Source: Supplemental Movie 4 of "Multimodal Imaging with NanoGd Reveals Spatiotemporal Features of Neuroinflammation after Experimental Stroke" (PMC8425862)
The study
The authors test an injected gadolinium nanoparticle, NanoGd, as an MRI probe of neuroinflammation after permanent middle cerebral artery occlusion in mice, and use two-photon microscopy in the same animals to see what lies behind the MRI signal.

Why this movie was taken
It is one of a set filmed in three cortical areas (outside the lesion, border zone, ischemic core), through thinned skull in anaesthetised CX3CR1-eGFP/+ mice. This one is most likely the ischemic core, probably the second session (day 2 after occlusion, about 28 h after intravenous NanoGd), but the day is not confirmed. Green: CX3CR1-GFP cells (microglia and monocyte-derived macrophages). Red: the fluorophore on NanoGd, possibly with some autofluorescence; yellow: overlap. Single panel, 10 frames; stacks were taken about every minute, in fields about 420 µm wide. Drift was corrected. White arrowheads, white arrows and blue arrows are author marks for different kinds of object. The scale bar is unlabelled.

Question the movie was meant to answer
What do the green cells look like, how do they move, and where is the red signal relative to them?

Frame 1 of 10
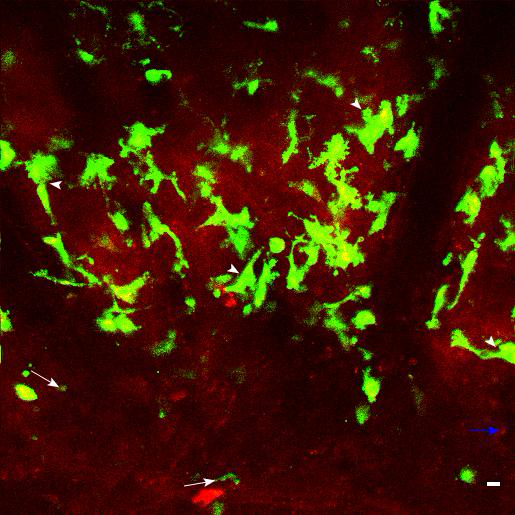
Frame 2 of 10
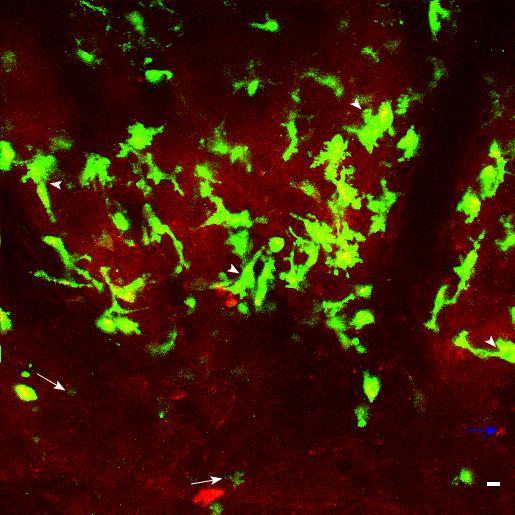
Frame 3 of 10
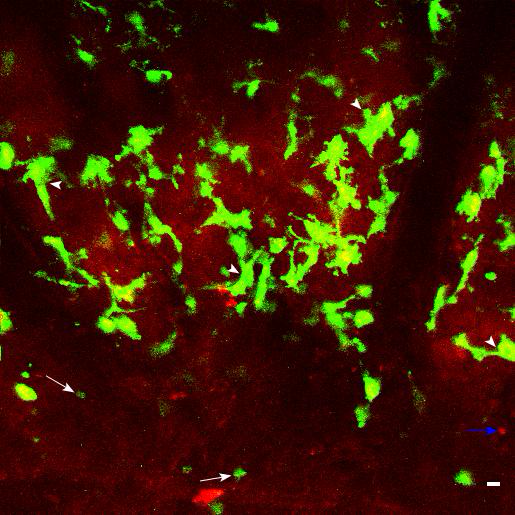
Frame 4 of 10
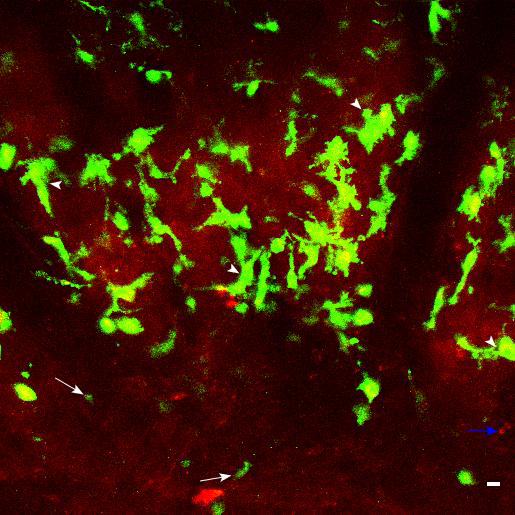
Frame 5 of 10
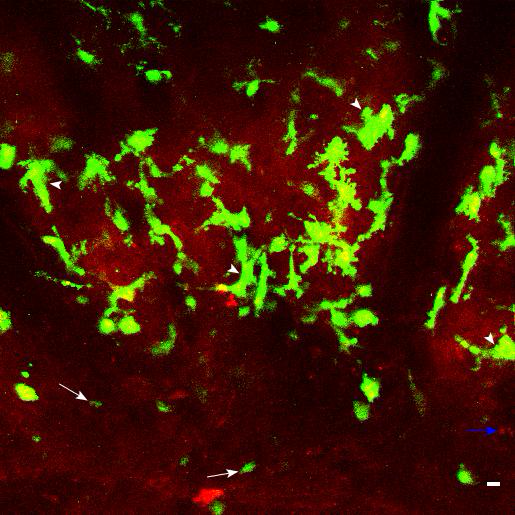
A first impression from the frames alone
A dim GFP body appears to leave the star-shaped cell and join the arrowhead pair, an exception to 'anchored bodies'. Seen: in frames 1-2 a dimmer GFP mass lies against the underside of the star-shaped cell. In frames 3-5 it narrows and reaches the top of the arrowhead cell. Its upper edge then recedes, and by frames 8-10 a dark gap separates it from the star-shaped cell while GFP sits on top of the arrowhead pair. From the field width, the upper edge shifts roughly 20 µm in about 9 min (about 2 µm/min), while the star-shaped cell stays put. Inference: a deeper cell may be migrating through the crowd. Alternatively, the arrowhead cell may be retracting a broad process, or the mass may be leaving the imaged depth. The notes call cluster bodies anchored, so a slow mover here would mean that small travellers and rooted cells are not the only two classes.

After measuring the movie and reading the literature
One stroke-core cell seems to switch neighbours
In the dead core of a mouse stroke, one body-sized green mass moves about 20 µm in nine minutes away from one immune cell and onto another, most likely a single travelling cell among mostly stationary neighbours, although an arm being pulled in by the second cell is not excluded.

The deciding test, following the mass through depth with a nucleus or single-cell label, cannot be run here: only clipped 2D frames are public. What follows concerns one event in one movie.

In the ischemic core two days (probably) after stroke, CX3CR1 cells crowd together. The authors treat large ones as less dynamic and small round ones as mobile. The first reader saw one body change neighbours.

The movement is real. The field drifts by at most 0.3 px and the star-shaped cell stays put. Beneath it, the rear edge of a green mass recedes from y=230 to y=253 over frames 2-10, about 2.35 µm/min if the field is 420 µm wide; the scale bar disagrees by nearly twofold. The gap behind it is open by frames 5-6.

Whose body it is remains inferred. Favouring a separate travelling cell (about 55%): in frame 2 the mass is a free island at thresholds 120-160, at least body-sized, and its bulge of brightness moves from y=240 to y=260 rather than an arm merely shortening. Against: at lower thresholds it is bridged to both neighbours, and from frame 3 it is one object with the arrowhead cell. Between frames 3 and 10 the upper territory loses 314 px² but the pair core gains only 14, while the arrowhead cell's left process gains 151. That is what one cell pulling in an arm and pushing out another would do, so I give retraction about 30%; hidden overlap in projection could also explain it. GFP in a narrow window falls 12%, though a wider window ends level.

The suggested third class is not supported. No fully followed body of 39 moved 12 px in frames 1-10, and the median is about 2 px: anchoring is the rule. The tracker, however, loses this very mass after frame 6 at best, so similar movers may be missed. One marked small traveller nets about 3.6 µm/min, only 1.5 times faster.

The paper states that core cells are 'highly motile and/or mobile' and shows stills of apparently this field, but not this event; Figs 5 and S3-S6 add no motion measurements. The nearest known result, reactive cells in prion slices that travel and pause in body contact at 13-19 µm/h, already covers the behaviour. What is left is one probable, faster instance between two GFP cells in a living infarct; cell type, cause and mechanism are untested.

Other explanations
(a) The arrowhead cell retracts a broad arm and extends another process: about 30%. For: one object from frame 3; left process gains 151 px² as the top shrinks; another marked cell retracts a long process in this movie. Against: gap in frame 1 (G=33) and bulge travel. (b) The star cell's lobe detaches: about 7%. For: continuous with the star in frame 1 at all thresholds. Against: it moves away while the star's edge stays. (c) The mass leaves the imaged depth or dims: about 7%. For: 12% loss in the narrow window. Against: one-sided sharp receding front (4-8 px), wide-window GFP ends level. (d) Drift, splice or display artefact: about 1%.

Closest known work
Nearest: PMC12782555 (passages opened): reactive Cx3cr1-EGFP cells in prion-infected slices are high- or low-mobility, translocate the soma along a process and pause in body-to-body contact with neurons, 13-19 µm/h. Same: large reactive cells that move between partners. Differs: slice, prion, neuronal partners, roughly 7-10 times slower. Left as new: one probable instance between two GFP cells in a living infarct core, at about 2.4 µm/min. PMC13476746 (passages opened): in vivo microglia toward laser lesions, about 3 µm/h, 4-h sampling. PMC10629543 (passages opened): about 5% of cortical microglia mobile, about 12 µm per 12 h. PMC4802843 (passages opened): healthy rabbit slices about 0.1-1.5 µm/min, inflamed slices about 0.05-0.3. PMC5865173 (passages opened): amoeboid LysM-EGFP cells highly motile in vivo in EAE. PMC4329193 (passages opened): CX3CR1-GFP after photothrombosis, counts and soma sizes. PMC4073275 (passages opened): zebrafish brain phagocytes; no speeds in the passages read.

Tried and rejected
Drift, duplicated frames, local warping: not found. Red/green ratio as identity tag: fails. Dimming in place: unlikely. My own first claim that 'anchored' is too strong for the whole crowd: withdrawn. Although 8 patches are vacated, several are retractions or shape changes, and followed bodies have a median net shift near 2 px with only 0 or 1 of 28-46 reaching 12 px at four settings. Tracker positive control: it follows the mass in frames 2-6 at two settings, then loses it, so it cannot count such movers. Speed controls: white-arrow cell (229,476) to (259,450), about 3.6 µm/min; two isolated bright cells shift about 2 and 4 px. Side lead: the vacated patch is poor in red (49 against 81 in its ring) and was already fairly dark; perhaps a vessel or shadow, untested.

